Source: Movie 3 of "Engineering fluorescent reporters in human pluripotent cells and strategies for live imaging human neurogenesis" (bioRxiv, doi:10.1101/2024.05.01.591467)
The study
The authors use the piggyBac transposon system to put fluorescent reporters into human pluripotent stem cells, or into neural tissue grown from them, and film cell behaviour in neural rosettes (cultured neuroepithelium whose cells point their apical ends at the rosette centre).

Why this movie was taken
To follow individual cells in spinal cord rosettes made from H9 human embryonic stem cells. Reporter plasmids were lipofected at day 8-9, so only scattered cells are labelled. Red is pm-mKate2, marking the plasma membrane; green is H2B-mEos3.2, marking chromatin in the nucleus. The authors selected cells with a basally located nucleus and a long process inserted into the apical surface. Single panel; from the nucleus position, basal is probably left and apical right, but no label says so. DeltaVision widefield imaging, deconvolved maximum projections of 30-40 planes 1.5 µm apart, one frame every 10 min; the printed clock runs 0 to 1220 min. Exact culture day and scale are not stated for this movie.

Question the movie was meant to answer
How do the cell body, the nucleus and the long process of one such cell behave over many hours?

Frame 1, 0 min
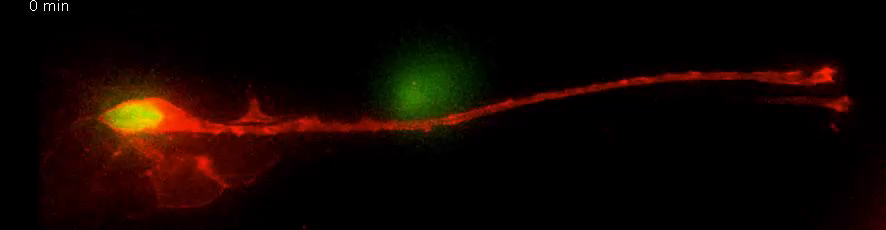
In this cultured spinal cord neuroepithelium, each progenitor spans the tissue as a thin, polarised cell, anchored by an apical endfoot held by adherens junctions at the rosette centre. In neuroepithelia generally, progenitor nuclei shuttle along this axis with the cell cycle, moving basally in G1 and returning apically to divide. A newborn neuron instead keeps its nucleus basal and eventually withdraws its apical process, in chick and mouse cord by shedding the tip (apical abscission). Position alone cannot separate these fates, so hours of filming test whether this nucleus returns, stays, or moves as the process detaches.

The cell is now in interphase and fully extended: H2B fills a smooth oval with no condensed chromosomes, at the basal end of the soma. Membrane-marker signal is concentrated on the apical side of the nucleus, where the soma tapers into the process; this probably includes Golgi and endosomal membrane. The process runs unbroken to a swollen tip, consistent with an attached endfoot. A second tip beside it may be a branch or another cell's endfoot. Short protrusions near the soma suggest active membrane there. Fainter membrane beside the soma probably belongs to a neighbour, and the diffuse H2B patch midway is probably another cell's out-of-focus nucleus.

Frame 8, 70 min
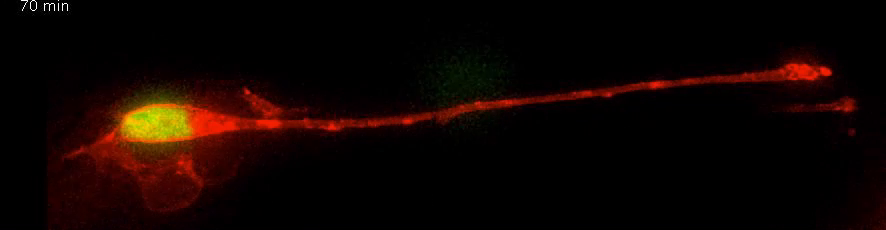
The nucleus is being deformed inside a still-basal soma rather than migrating. H2B outlines an oval that rounds by 20 min, stretches with an indented flank at 40-50 min, then becomes blunt and brick-shaped. Its apical edge now sits somewhat closer to the process, but its basal edge only wavers, so this is not a sustained return toward the apical surface. Actomyosin and microtubule motors probably squeeze and pull the nucleus, although crowding by neighbours could also contribute. Chromatin stays uncondensed, so there is no sign of mitosis.

The process remains continuous but becomes slimmer and straighter, with small membrane beads that may be transported vesicles or local swellings. From 40 min its tip fills into a ragged swelling, showing endfoot remodelling; it lies slightly farther behind the neighbouring tip, too little to call detachment. At 70 min a thin basal extension is clear beside the soma, possibly a new protrusion or basal process, or a neighbour's membrane. The midway H2B patch faded while this nucleus stayed bright, suggesting that other nucleus moved farther from the imaged planes.

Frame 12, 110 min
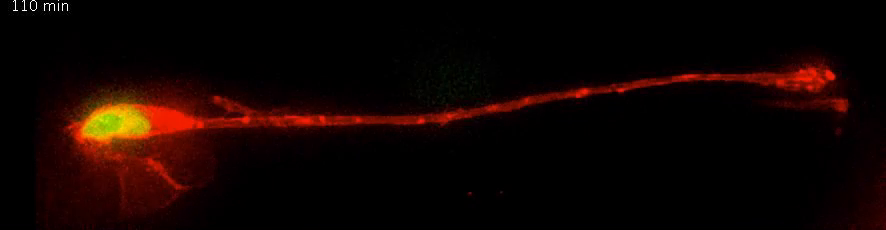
The soma now advances basally in two steps: a protrusion swells, then the nucleus moves into it. The thin basal extension broadens by 80 min and becomes a rounded bulge at 90 min, joined to the soma by a narrow waist. H2B shifts basally between 80 and 90 min; by 110 min the bulge has nearly gone and the nucleus occupies the basal end. This supports the extension being this cell's own protrusion and reverses the slight apical shift noted earlier. The bulge could be a pressure-driven bleb or a leading swelling, with actomyosin or microtubule forces probably moving the nucleus. The neighbour's membrane also drifts basally, though less, so tissue movement contributes.

The distance from nucleus to apical tip lengthens while the process stays continuous, which argues against withdrawal. The swollen endfoot becomes ragged, and by 110 min a bright cap at its extreme apical end is marked off by a slight waist, so the endfoot is being remodelled close to the apical surface. Chromatin remains uncondensed: this is interphase movement, which does not yet distinguish progenitor from neuron.

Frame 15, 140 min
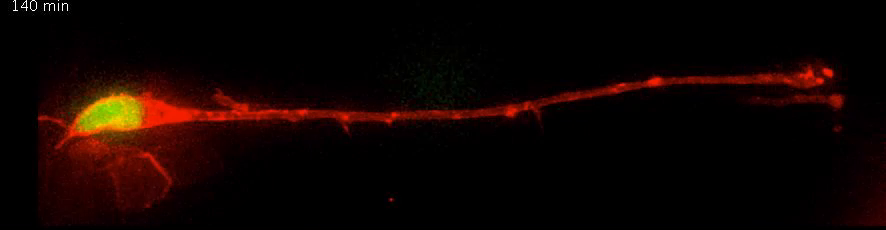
The soma is now exploring basally with thin processes rather than a broad bulge. Its basal end is blunt at 120 min, but by 130 min it has drawn out into a stout, forked protrusion. By 140 min two slender arms remain, one reaching the edge of the imaged area, although a neighbour's membrane could contribute to that one. The switch from swelling to thin arms suggests actin-driven growth. These could be a progenitor's basal process or early neurites, and shape alone cannot decide.

The nucleus stretches at 120 min with an indented flank, then shortens as its apical side draws in while its basal end holds and tapers toward the protrusion. Pushing from behind or pulling from the front could explain this. Chromatin stays uncondensed.

The process sprouts fine side filopodia, one by 130 min and several by 140 min, probably sampling neighbours. At its apical end, the bright cap is being set apart from the rest of the endfoot: it is linked to the ragged swelling by a bridge at 130 min, and by 140 min only dim signal joins them. The swelling behind it breaks into bright strands. This could be the start of tip shedding, or a local constriction that will refill. The process itself has not withdrawn.

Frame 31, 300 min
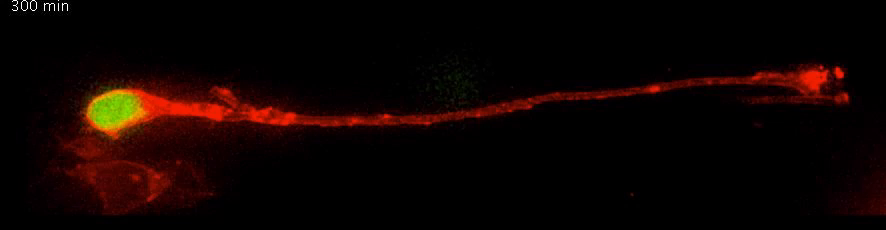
The cell's apical tip comes apart in this interval. The bright cap that was narrowly joined to the endfoot is set off by a gap by 160-170 min and keeps its own identity afterwards, while the endfoot behind it stays ragged and fills into a denser swelling by 300 min. The cap was part of this process when it separated, so this is probably shed apical membrane. In chick cord, differentiating neurons shed apical and ciliary membrane this way through apical abscission, driven by actomyosin constriction (PMC5653239). No junction, cilium or actin marker is present, and dim signal still lies in the gap, so a thin link could persist. The process does not withdraw.

The soma has given up its basal exploration: both arms at its basal end are gone by about 170 min, and no lasting extension replaces them. They were therefore transient protrusions rather than a stable basal process or an established neurite. The nucleus loses its taper and becomes a compact oval, with a brief return to a pointed shape at 220 min and no sustained apical shift. H2B still shows no condensed chromosomes.

The side filopodia vanish by 170 min, then the process near the soma thickens and becomes lumpy. At 250-270 min a narrow neck separates this swelling from the soma; by 300 min the neck has widened. Cytoplasm and membrane organelles are probably entering the process; in migrating neurons, similar swellings can precede nuclear movement, but local remodelling is equally possible here.

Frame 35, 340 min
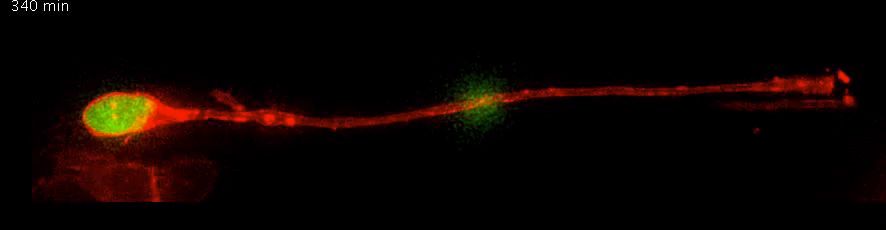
The process moves its membrane and probably cytoplasm in a pulse, without the nucleus following. The neck beside the soma tightens again, and by 320-330 min it is a thin link, with the swelling beyond it a compact bulge and a small bead in the link at 330 min. By 340 min the bulge has dispersed: the soma tapers smoothly into the process again, with smaller beads farther along. Local actomyosin constriction with organelle transport could do this, although membrane tension alone can bead a process. This weakens the idea that the swelling prepared nuclear entry: the nucleus lengthens slightly toward the process but stays basal, with no condensed chromosomes.

The separation of the apical cap is now clearer. The endfoot loses its dense swelling and becomes blunt, and from 320 min a dark gap lies between it and the bright cap. This supports apical abscission, although an unresolved strand could remain. The blunt end has not drawn back from the neighbouring tip, so shedding has not been followed by withdrawal.

The midway H2B patch brightens and shifts apically, probably another progenitor's nucleus migrating while it nears the imaged planes.

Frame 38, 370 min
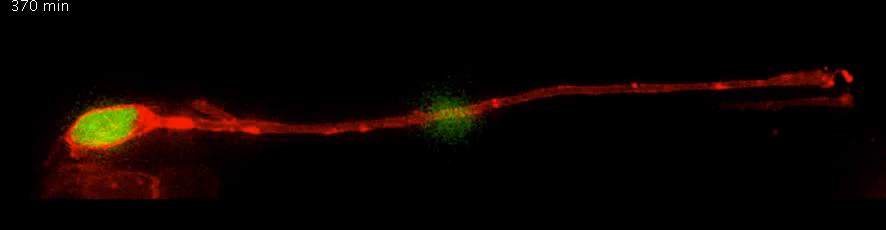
The soma moves basally again, and the neck between it and the process pinches as it goes. By 350 min the nucleus has begun to shift and the neck has narrowed; at 360 min the nucleus lies farther basal, its apical face indented, and only a thin thread joins the soma to a compact swelling. The neighbour's membrane scarcely follows, so this is mostly the cell's own movement. Actomyosin contraction apical to the nucleus could push it basally, or basal traction could stretch the neck. By 370 min the neck has refilled, the nucleus holds its new position and elongates, and a short stub projects from the basal end. The recurring pinch and recovery suggest reversible remodelling rather than severing.

At the apical surface the opposite holds: the gap between endfoot and cap darkens to almost background and does not refill, as expected if the cap has been shed. The endfoot nonetheless keeps its place, so the cell lengthens as its soma moves basally. Small beads dot the apical half of the process, possibly membrane cargo. The chromatin remains uncondensed. The midway nucleus drifts back basally, so its earlier apical shift was not sustained.

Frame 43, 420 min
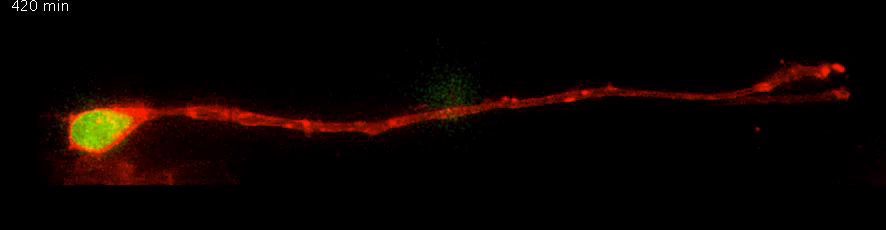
The cell holds its basal position while its process bends, so the preceding basal advance has stalled. The nucleus shifts slightly apically by 390 min, then returns basally by 400 min. It rounds by 410 min and becomes a teardrop pointing toward the process at 420 min. The basal stub is gone by 380 min, and another short protrusion at 410 min has retracted by 420 min, so basal probing remains transient. Chromatin stays uncondensed.

The process becomes more sinuous, especially between 410 and 420 min, although soma and tip remain about equally far apart. This suggests added length or slack, or displacement by neighbours. The side projection near the soma folds into a thickened, lumpy stretch of process, while the neck stays thin but continuous.

The gap between endfoot and cap stays dark through 400 min, then narrows at 410-420 min as the end of the process moves toward the cap. Cap and endfoot remain distinguishable, so this looks like contact or overlap rather than proof that the two were never separate. The second tip's stalk runs as a separate strand below the process and meets it only where the process sags, favouring another cell's process.

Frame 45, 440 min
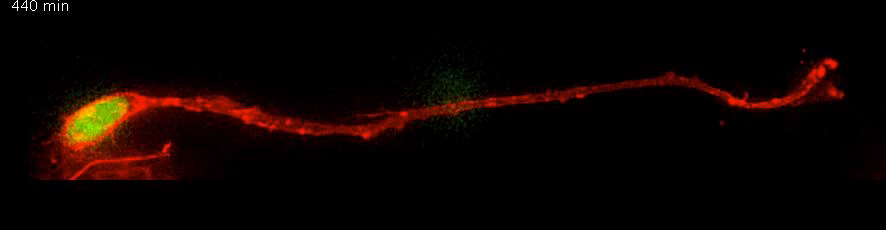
The process is buckling: its apical part goes from nearly straight to a deep bend by 430 min, which persists at 440 min, while soma and endfoot stay about equally far apart. This strengthens the case for slack or added length, though pushing by neighbouring cells could also bend it. The bend carries the process across the neighbouring stalk, so the two look like a fork; their overlap cannot show that they belong to one cell.

The bend also brings the end of the process up against the shed cap, and the two nearly merge, still divided by a dimmer line. The process could be touching the cap or only overlapping it in projection. Neither the endfoot nor the neighbouring tip withdraws.

The soma tilts as its nucleus elongates and narrows, probably through cortical squeezing or pull from the bent process. A rounded side bulge at 430 min is gone by 440 min, consistent with a transient bleb. The nucleus remains basal, without condensed chromosomes. A fine filopodium extends from the mid-process back toward the soma.

Beside the soma, a slender process with a ragged tip appears at 430 min and is sharper and straighter at 440 min. It probably belongs to a neighbour, perhaps a neurite, because no connection to this soma is visible.

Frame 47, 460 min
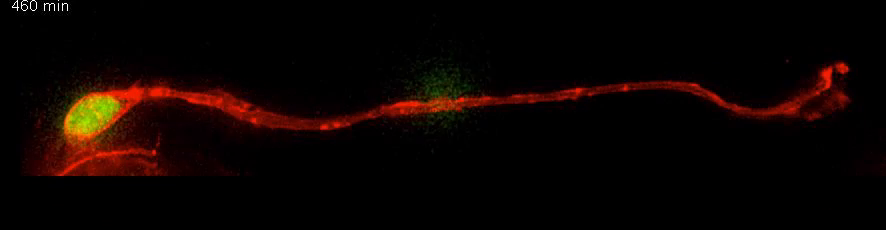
The nucleus makes a brief excursion and recoils, again without starting an apical return. By 450 min it is narrower and slightly farther apical; by 460 min it lies back near its starting position, shorter and rounder. The neighbour's process also moves basally in the second step, so tissue movement probably contributes, while relaxing cortical tension could explain the rounding. Chromatin stays uncondensed. Membrane signal packs into the cone between nucleus and process, where a small spur appears, so this side of the soma is still remodelling.

The process smooths as its mid-process filopodium retracts, and the bend near the soma moves basally. This argues for slack redistributing along the process, although crowding could also displace it.

At the apical surface, the upswept end of the process and the cap together form a hook at 450 min; by 460 min the cap is again distinct, so their contact was brief and the cap does not move back with the process. The neighbouring tip spreads into a fainter, ragged sheet, and at 450 min its stalk is resolved as a separate strand beside this process, supporting a second cell. The process end stays near the apical surface, so shedding is still not followed by withdrawal.

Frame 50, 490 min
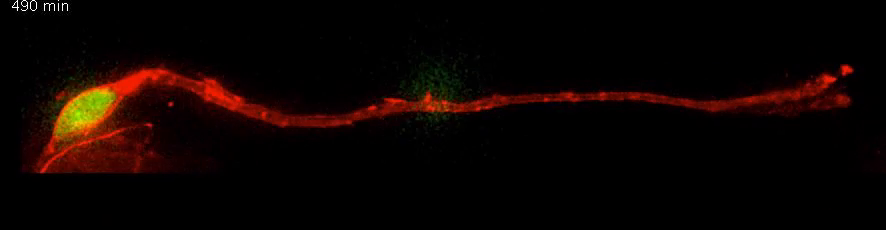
The soma is probing basally again, and this time it edges basally and its nucleus reshapes toward the protrusion. By 470 min a stout process extends from the basal end and the H2B outline stretches into a taper pointing at it; by 490 min the process has thinned to a short spike and the nucleus has eased back apically, still tapered. The neighbour's process shifts the same way, by less, so tissue movement accounts for part of this. Traction through the protrusion or cortical squeezing could shape the nucleus. The chromatin stays uncondensed.

Membrane marker fills a thick cone apical to the nucleus, probably Golgi and endosomes, which by 490 min rises into an arch. Meanwhile the deep apical bend flattens, supporting slack shifting basally along the process. Short filopodia come and go along the shaft.

The process end settles back from the cap, and from 470 min the dark gap between them is open again. This second opening, with the cap left in place, strengthens the case that it has been shed. The process end and the neighbouring tip lie close together in a broad, ragged splay, and neither withdraws.

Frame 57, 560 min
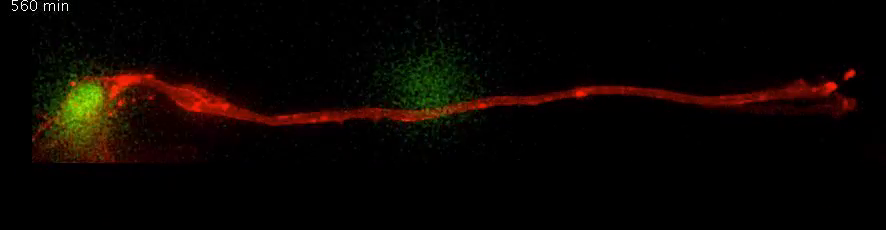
The soma and its surroundings have probably moved out of the imaged planes while the apical end of the process stays in focus. From 510 min the nuclear outline and soma membrane blur, and by 540 min H2B is a diffuse cloud; the neighbour's process fades too, although the process and apical tips stay sharp. Tissue shifting in depth explains this better than motility of one cell. By 560 min the H2B signal is compact and rounder, still basal, suggesting partial return to focus. The blur hides chromatin texture, so the rounding cannot be read as mitotic, and the midway nucleus's apparent brightening may reflect display scaling.

The arch beside the soma stays high to about 520 min, completing the basal shift of slack, and then flattens by 550-560 min as membrane gathers into a lumpy swelling beyond it. Tension from the displaced soma could straighten it, though a bend in depth would also look flatter. Its junction with the soma looks split at 560 min, but the defocused membrane prevents calling a break.

The mid-process filopodium has retracted by 510 min. At the apical surface the cap stays separate from the tapered process end across a dark gap, with no sign of rejoining, and the process does not withdraw.

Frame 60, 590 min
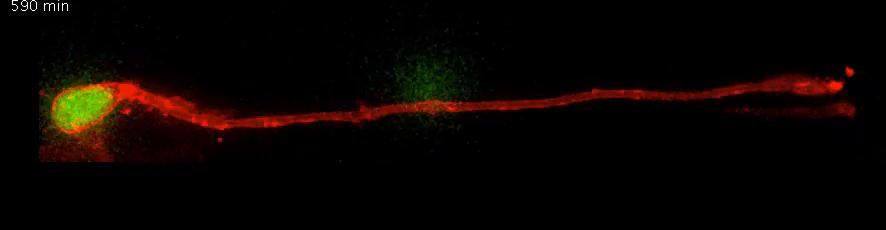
The soma has come back into the imaged planes with its nucleus still basal and in interphase. By 590 min H2B is again a smooth oval without condensed chromosomes, closely wrapped by plasma membrane and tilted toward the process. This supports the earlier reading of a shift in depth. The junction that looked split is continuous, so it was not a break. The soma's basal end is rounded, without a clear protrusion.

The lumpy swelling beside the soma spreads into a longer, slimmer taper, while membrane gathers next to the nucleus, probably as organelles and cytoplasm redistribute. The bend's low point ends closer to the soma, consistent with slack shifting along the process. A short mid-process protrusion appears at 590 min.

At the apical surface, the process swells into a spindle behind its tip, which stays beside the shed cap across an open gap. The neighbouring tip's stalk fades, perhaps by thinning or leaving focus, but its end remains. The process has lost its cap without drawing back.

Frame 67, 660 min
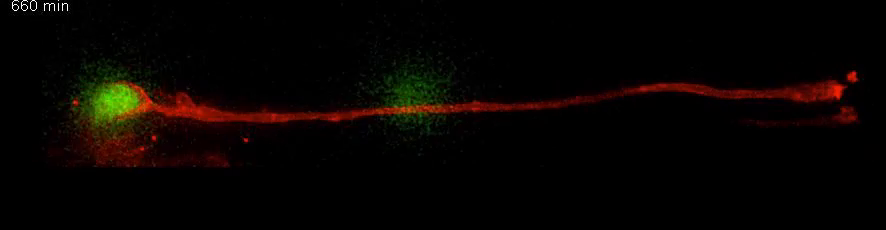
The soma now draws toward its process, a modest apical shift rather than an established return. H2B creeps apically until 640 min, then moves faster to 660 min. The midway nucleus and small membrane particles nearby also shift apically in the last step, so tissue movement accounts for part of this. At 650 min membrane signal fills a cap between nucleus and process; by 660 min the nucleus has moved into that cap, suggesting some motion within the soma, by pushing from behind or pulling from the front. The nucleus is still the basal end of the cell. Its chromatin appears uncondensed, though blur from 610-640 min limits that reading.

As the soma approaches, its sloping, thick junction becomes a short taper with a narrow neck, and a rounded side bulge from 640 min shrinks. The near process flattens while a bow in its apical part moves basally, consistent with slack travelling along the process.

The process end unhooks after 620 min and spreads into a broader, frayed tip. It stays close to the shed apical fragment without rejoining it. Since the soma moves toward the tip rather than the tip toward the soma, the shortening is not process withdrawal.

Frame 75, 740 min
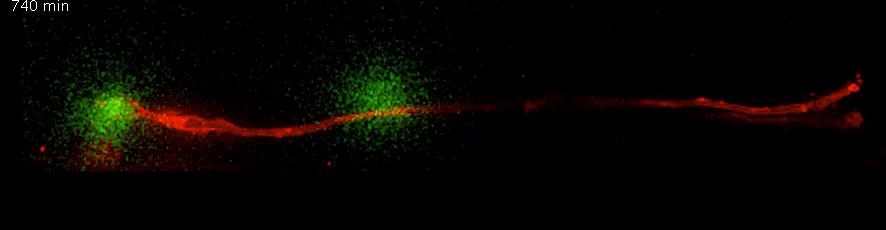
The soma's apical shift reverses, so it was an excursion rather than the start of a return. The nucleus edges closer to the process at 670 min, falls back by 690-700 min and then holds. It remains uncondensed through 710 min; afterwards the soma blurs, probably leaving the imaged planes, and chromatin becomes unreadable. The midway nucleus drifts basally while this one stays near its place, so the two are moving partly independently.

The process again gains slack. Near the soma it sags into a deeper bow, while its apical end buckles suddenly at 700-710 min, curving toward the neighbouring stalk before relaxing by 740 min. Added length, lost tension or pushing neighbours could each do this. Membrane collects in a spindle beyond the soma as the side projection there subsides, probably shifting cargo or cytoplasm.

The frayed process end narrows into a slim tip, separated from the shed cap through 720 min and close against it by 740 min as the bend relaxes. The cap does not follow the buckling, as expected of a detached piece. The mid-process fades from 710 min, nearly vanishing at 730 min, but neither side recoils, favouring defocus or thinning over a break.

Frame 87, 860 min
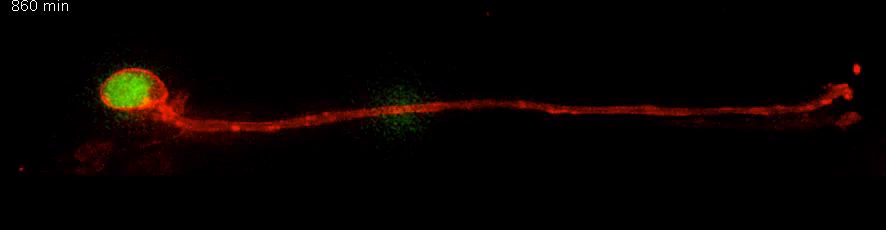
The apical cap is now left behind beyond doubt as a separate piece, while the soma returns to focus still basal and in interphase. By 760 min the cap stands across a dark gap from the process end, and from about 810 min the gap widens as the end slips slightly basally and toward the neighbouring tip, then clumps. This growing distance supports completed apical abscission. The process has drawn back only slightly, so detachment here is not followed by the prompt retraction described in chick cord (PMC7252506); the end may still adhere to neighbours.

The soma stays blurred through 780 min, then sharpens, and by 860 min the membrane marker encloses a smooth oval with no evident basal protrusion. H2B is uncondensed and sits toward the basal side, leaving an apical pocket of cytoplasm that probably holds organelles. The nucleus shifts apically around 800 min, then partly falls back, so there is no sustained return. The soma also moves sideways relative to its process, sharpening their junction; neighbours may be pushing it, or cortical tension may be reshaping it.

The mid-process is continuous by 780 min, so its earlier fading was not a break. The near spindle thins and its bow flattens, while ruffled membrane persists at the junction, suggesting redistributed membrane and slack.

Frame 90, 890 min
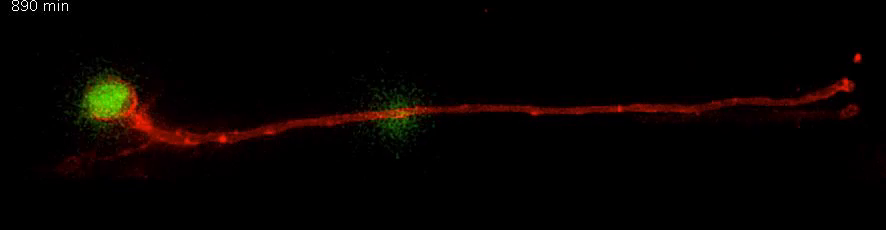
The soma moves basally again by 880 min and then holds, while the apical end of its process stays in place, so the cell lengthens slightly. The midway nucleus shows no matching sustained shift, which favours movement of this soma over whole-tissue drift. The apical cytoplasmic pocket narrows as membrane closes around the nucleus, and the ruffled junction smooths into a tapered neck, probably through cortical remodelling. H2B appears rounder and uncondensed, although a blurred basal outline limits the shape reading.

The near process sags more deeply. A bright bead there appears to step toward the soma over successive frames, farther than the soma itself moves; this could be retrograde membrane cargo or a local swelling, if it is the same bead.

From 870 min a faint strand extends basally from near the junction. It could be a branch of this cell, but a neighbour's membrane crossing behind it is equally possible.

The clumped process end slims, and the shed cap lies still farther from it across a gap with no detectable membrane signal. The cap moves away while the end stays level with the neighbouring tip, so separation has grown without the process withdrawing.

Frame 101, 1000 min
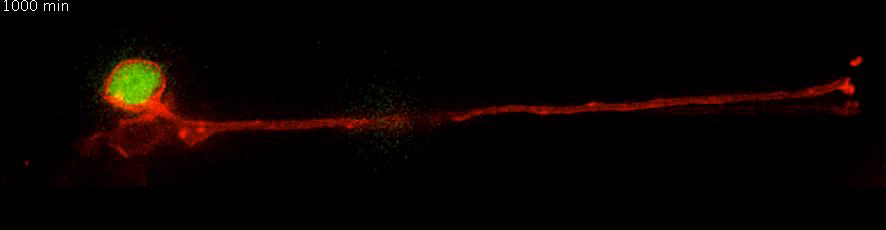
The soma now creeps apically from about 930 min, then swings sideways after 960 min, by roughly half a nuclear diameter overall. The midway nucleus does not follow, so this is mainly local movement, still too small to call an apical return. The nucleus stays basal, in interphase, inside a smooth, close-fitting membrane. Membrane spots over its apical side at 910-940 min give way to a band on the side facing the process, suggesting that organelles are repositioned or the soma turns.

The near process loses its bow and becomes nearly straight, probably because the displaced soma takes up slack. Its bend thickens into a triangular swelling with a bright bead and a brief spike at 980 min. The midway fading by 980 min resembles earlier defocus; neither side recoils.

Beneath the soma, the faint strand gives way to a membrane-bounded veil from 960 min. It could be this cell's lamellar protrusion, or a neighbour's soma pushing it sideways. The process end remains extended beside the neighbouring tip, apart from the shed cap, so the cell keeps its long process hours after losing that tip.

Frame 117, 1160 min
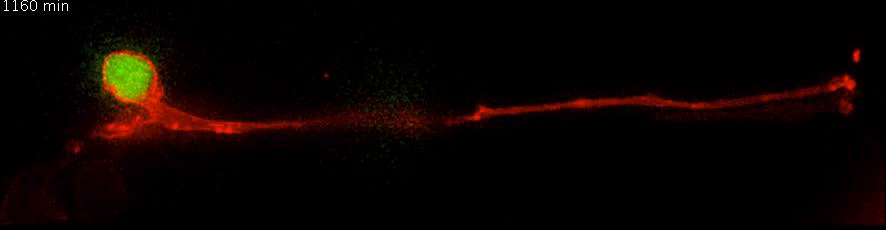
The soma stays basal in interphase while remodelling moves to its junction with the process, where a second, basal-directed extension takes shape. The veil beneath the soma draws into a fan by 1050 min, fades by 1080 min, then becomes a narrow, ragged arm from about 1100 min that persists, blunt-ended, at 1160 min. Its apparent continuity with the junction favours this cell's own protrusion, perhaps a basal process or early neurite, although faint neighbouring outlines nearby keep overlap possible.

Membrane signal gathers between nucleus and junction, and the triangular swelling becomes a long cone, probably holding organelles and cytoplasm. The nucleus shifts slightly apically at 1080 min, alongside the midway nucleus, then falls back. Its chromatin remains uncondensed and its shape varies, so there is no mitosis or sustained return.

The apical shaft buckles by 1080 min, then its bends and beads travel basally as it flattens, consistent with slack moving along the process. The mid-process remains faint and spread into a blur near the midway nucleus, which favours defocus; neither side recoils. The process end rounds up against the neighbouring tip, still apart from the shed cap, and does not withdraw.

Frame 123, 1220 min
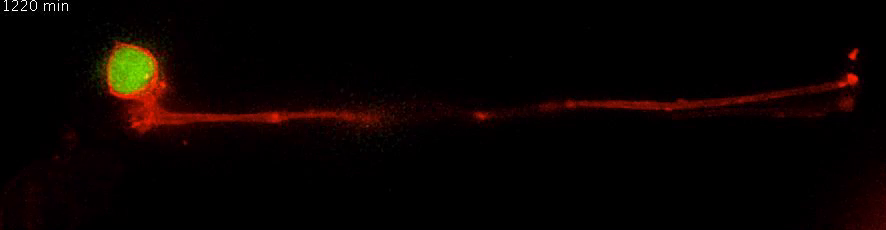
The cell ends the movie still basal and in interphase, having taken back its second extension. The arm at the junction frays and loops at 1170 min, spreads into a ragged fan by 1200 min, then collapses to a ruffled tuft by 1220 min. Its collapse into the junction strengthens the case that it was this cell's own, but argues against an established basal process or neurite; actin turnover probably drove it.

The long cone beside the junction narrows into a straight, even process that meets the soma at a sharp angle, suggesting that cytoplasm and membrane redistribute. The nucleus rounds, edges basally by 1180 min and drifts back, without condensed chromosomes. A membrane spot overlying it, probably a vesicle or organelle, moves toward its apical side.

The apical shaft flattens early, and its fading mid-stretch does not recoil. The process end compacts, and the bright cap that came off it earlier remains separate. Over 20 hours the cell shows neither division nor sustained apical return, but it does lose its apical tip. That favours a delaminating newborn neuron over a cycling progenitor, even though the process has not retracted by the end.

